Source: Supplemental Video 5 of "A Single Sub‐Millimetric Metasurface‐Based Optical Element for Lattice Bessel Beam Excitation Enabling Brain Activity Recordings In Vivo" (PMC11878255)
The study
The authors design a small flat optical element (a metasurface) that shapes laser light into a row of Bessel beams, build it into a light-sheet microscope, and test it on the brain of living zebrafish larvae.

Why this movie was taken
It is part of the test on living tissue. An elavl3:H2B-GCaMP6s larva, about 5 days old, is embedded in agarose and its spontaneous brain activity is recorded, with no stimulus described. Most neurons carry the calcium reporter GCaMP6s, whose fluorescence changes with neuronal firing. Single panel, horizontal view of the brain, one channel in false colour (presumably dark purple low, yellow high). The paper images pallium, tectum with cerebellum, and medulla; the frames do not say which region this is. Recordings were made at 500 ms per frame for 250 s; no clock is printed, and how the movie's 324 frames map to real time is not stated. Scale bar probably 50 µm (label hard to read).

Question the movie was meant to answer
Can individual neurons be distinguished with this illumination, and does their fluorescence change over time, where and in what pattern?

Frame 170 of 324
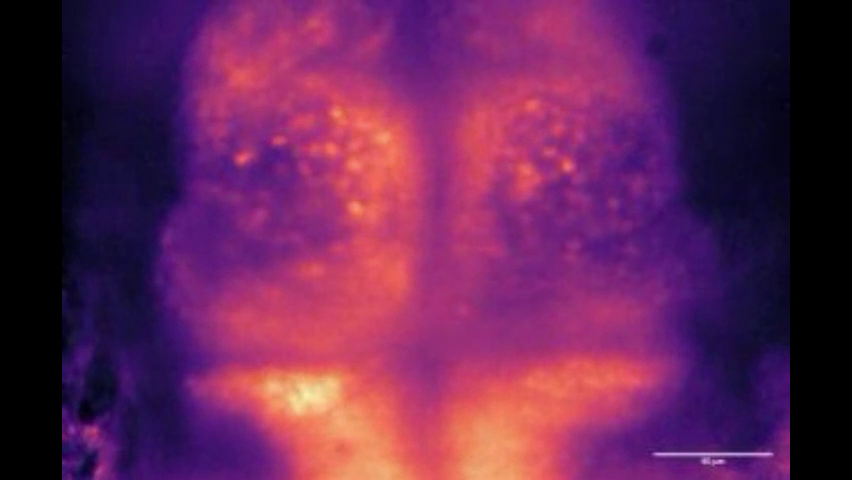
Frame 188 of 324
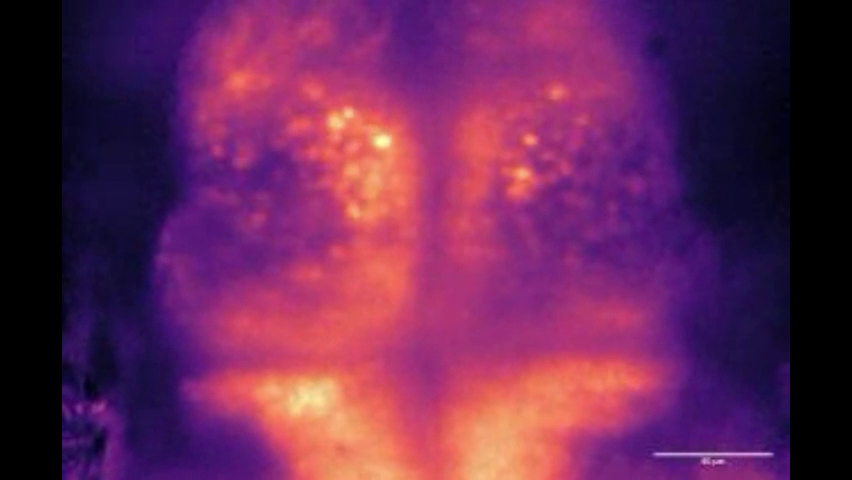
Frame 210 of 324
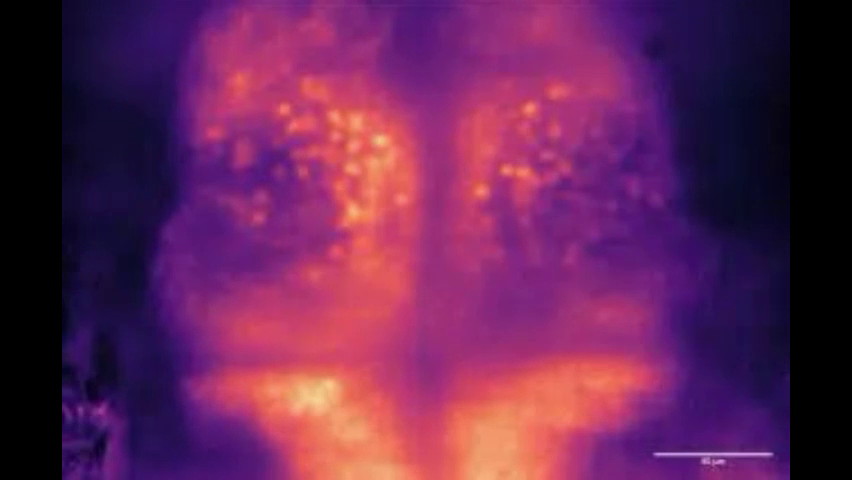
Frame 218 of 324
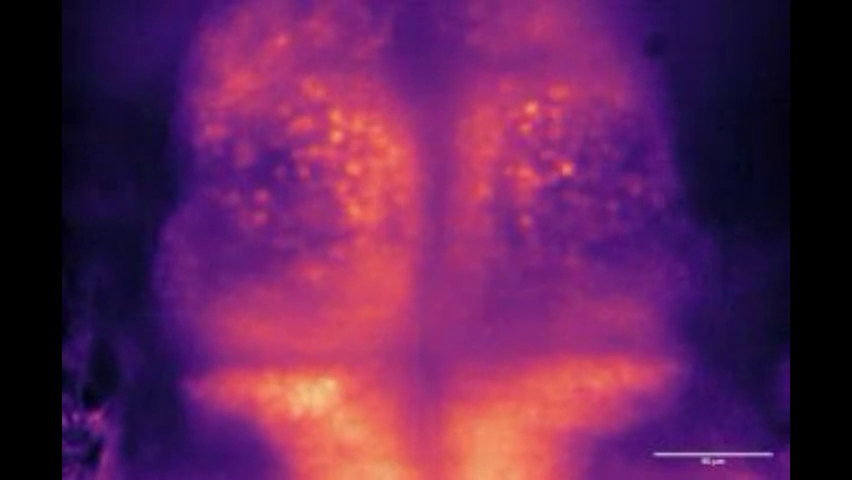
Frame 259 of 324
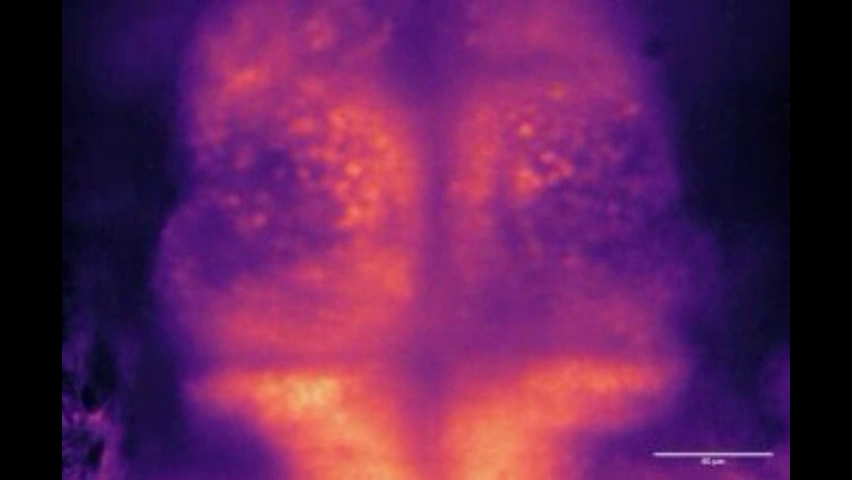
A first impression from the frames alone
Displacements without a cluster burst still coincide with flares of a few selected neurons, a different set each time. The summary sets the burst-linked displacements apart from small shifts without a whole-cluster rise. Several of those shifts still have a sparse neuronal partner. Two neighbouring neurons opposite the cluster brighten from frame 129 to 130, next to the shift near 131. The group at the far end opposite rises at 155-157, with the shift at 156. Cells on both sides flare at 173. One cluster cell and one midline-strip cell opposite stand out together at 268, next to the shift at 267. The larger displacements at 39-44 and 297-300 accompany the dense bursts. Neurons could therefore be recruited in proportion to, or specifically for, the kind of movement attempted (inference). The main rival is that each shift brings different cells into the plane.

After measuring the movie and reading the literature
Neuron flares near small shifts match chance
In one restrained fish larva, small groups of forebrain neurons flash near some small brain shifts, but counted over all eight such shifts these flashes are not clearly more common than at other times, and two of the neurons flash at more than one shift.

The tests that could settle cause (nerve or tail recording, paralysis, volumetric imaging) are not available, and the other four movies are optical. This is one larva.

The movie appears to show the pallium: the paper's pallium panel is a similar view. The first reader proposed that small tissue shifts without a cluster burst each recruit a few selected neurons, different each time, perhaps in proportion to movement.

The events are real. Sharp shifts occur at 132, 156, 173, 187, 199, 216, 235, 250, 267, 285 and 291, besides large ones at 39-45 and 297-301. Skin and brain move together; that the fish is attempting to swim is inferred. The named flares are real too. At 130 three nuclei on one side brighten within a frame while the tissue moves at most 0.25 px, two frames before the shift. Flares at 155 and 172 also begin before the shift. So cells sliding into the plane cannot explain these.

The association is not established. The eight burst-free shifts have 5, 10, 7, 2, 1, 4, 3 and 2 onsets: 34 against 26.7 expected (p = 0.14 random, 0.40 circular). Five of eight have three or more, but so do 65% of ordinary windows. The shift-free stretch 52-128 is as active. The finding named the four shifts with most onsets and left out 235, 250, 285 and 291, though 235 and 285 are among the largest. Those four give p = 0.009 as if chosen beforehand, but 0.10 corrected for picking the best four of eight.

Some results weigh the other way. Two of eight shifts have seven or more onsets (p = 0.10). The test is weak: 21% power for one extra neuron per shift, 64% for two, 92% for three. A small or intermittent link therefore remains possible. A pooled excess just after shifts (28 of 159 cells, p = 0.004) appears with 187, 199 and 216 included, which accompany a partial cluster rise, and disappears without them (10 cells, p = 0.27).

'A different set each time' is wrong as stated: 525,127 and 527,169 flare at both 130 and 172, and overlap matches general activity (5 against 5.5). Among these shifts, size does not significantly predict cell number (rho 0.24 to 0.46).

The paper plots bursts and sparse activity but no movement. Weak forebrain motor-related signals are already reported (PMC4841782).

Conclusion: real flares, real shifts, and no link beyond chance that this movie can show. 'Not real' refers to the link, not the flares; a sparse premovement signal is not excluded.

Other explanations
1. A weak or intermittent movement-related signal (about 30%). For: flares at 130, 153-155 and 172 start 1-3 frames before three shifts, on still tissue; 525,127 flares before 3 of 8 burst-free shifts; weak forebrain motor-related signals are known (PMC4841782). Against: comparable shifts at 235 and 285 have only 2 and 3 onsets. Of the 8 onsets of 525,127 in frames 52-291, 3 fall near burst-free shifts (1.3 expected), while 3 are at 96-111 with no shift. No cell passes correction over 159 cells with random times (p = 0.23-0.86, 8 shifts). Circular shifts give p = 0.004 for one window (-2..0; cell 330,147, which has only two onsets) and 0.05-0.57 otherwise.
2. Different cells brought into the plane (under 5% for the flares at 130, 155 and 172). Against: they begin while tissue steps are 0.14-0.25 px, and decay over several frames. Falling steps are not raised (11 against 8.1, p = 0.20). Not excluded for flares exactly at a shift, such as 267, or at the blurred frames 41 and 300.
3. Compression or registration artefact. Against: nuclear-sized spots alone change between 129 and 130; no repeated frames. Whole-field steps at 232 and 313 were not counted as shifts.
4. Burst-linked shifts produce the pooled excess. For: it is significant only with 187, 199 and 216 included.

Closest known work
Nearest, PMC4841782 (opened at selected passages): whole-brain light-sheet imaging with fictive swimming; motor-related signals 'were present, albeit weakly, in other areas including in the forebrain'. Same: spontaneous activity compared with motor output in larvae. Differs: paralysed fish, nerve recordings, volumes. Left as new: only an unproven idea that a few single forebrain cells fire before some small shifts.
PMC11167523 (opened at selected passages): spontaneous activity in 4-day H2B-GCaMP6 larvae paralysed with alpha-bungarotoxin; unstable recordings discarded. Abstract: spontaneous activity in all brain regions. Same: spontaneous activity, same kind of reporter. Differs: no motor correlation.
PMC11878255 (source, opened): plots sparse and population activity, not movement.
PMC12393609, PMC10942351 (abstract openings only): imaging during tail movement or behaviour.

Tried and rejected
Rigid traces for five regions (first attempt failed). First set of 151 nuclei chosen by brightness: pooled excess at 11 shifts, window -2..+2, p about 0.03. Second set of 159 chosen by temporal change, which favours flaring cells, with burst frames excluded. Per-cell coupling with maximum-statistic correction: a few circular p values of 0.004-0.006, random-time p 0.09-0.25. An earlier injection test in a check added onsets on top of the observed excess and overstates sensitivity; replaced by the power test in a check. Scaling, identity and direction: nothing firm. Limits: inverted false-colour compressed video with an approximate colour scale, blurred neighbouring nuclei, 8 events, unknown frame timing, one larva.

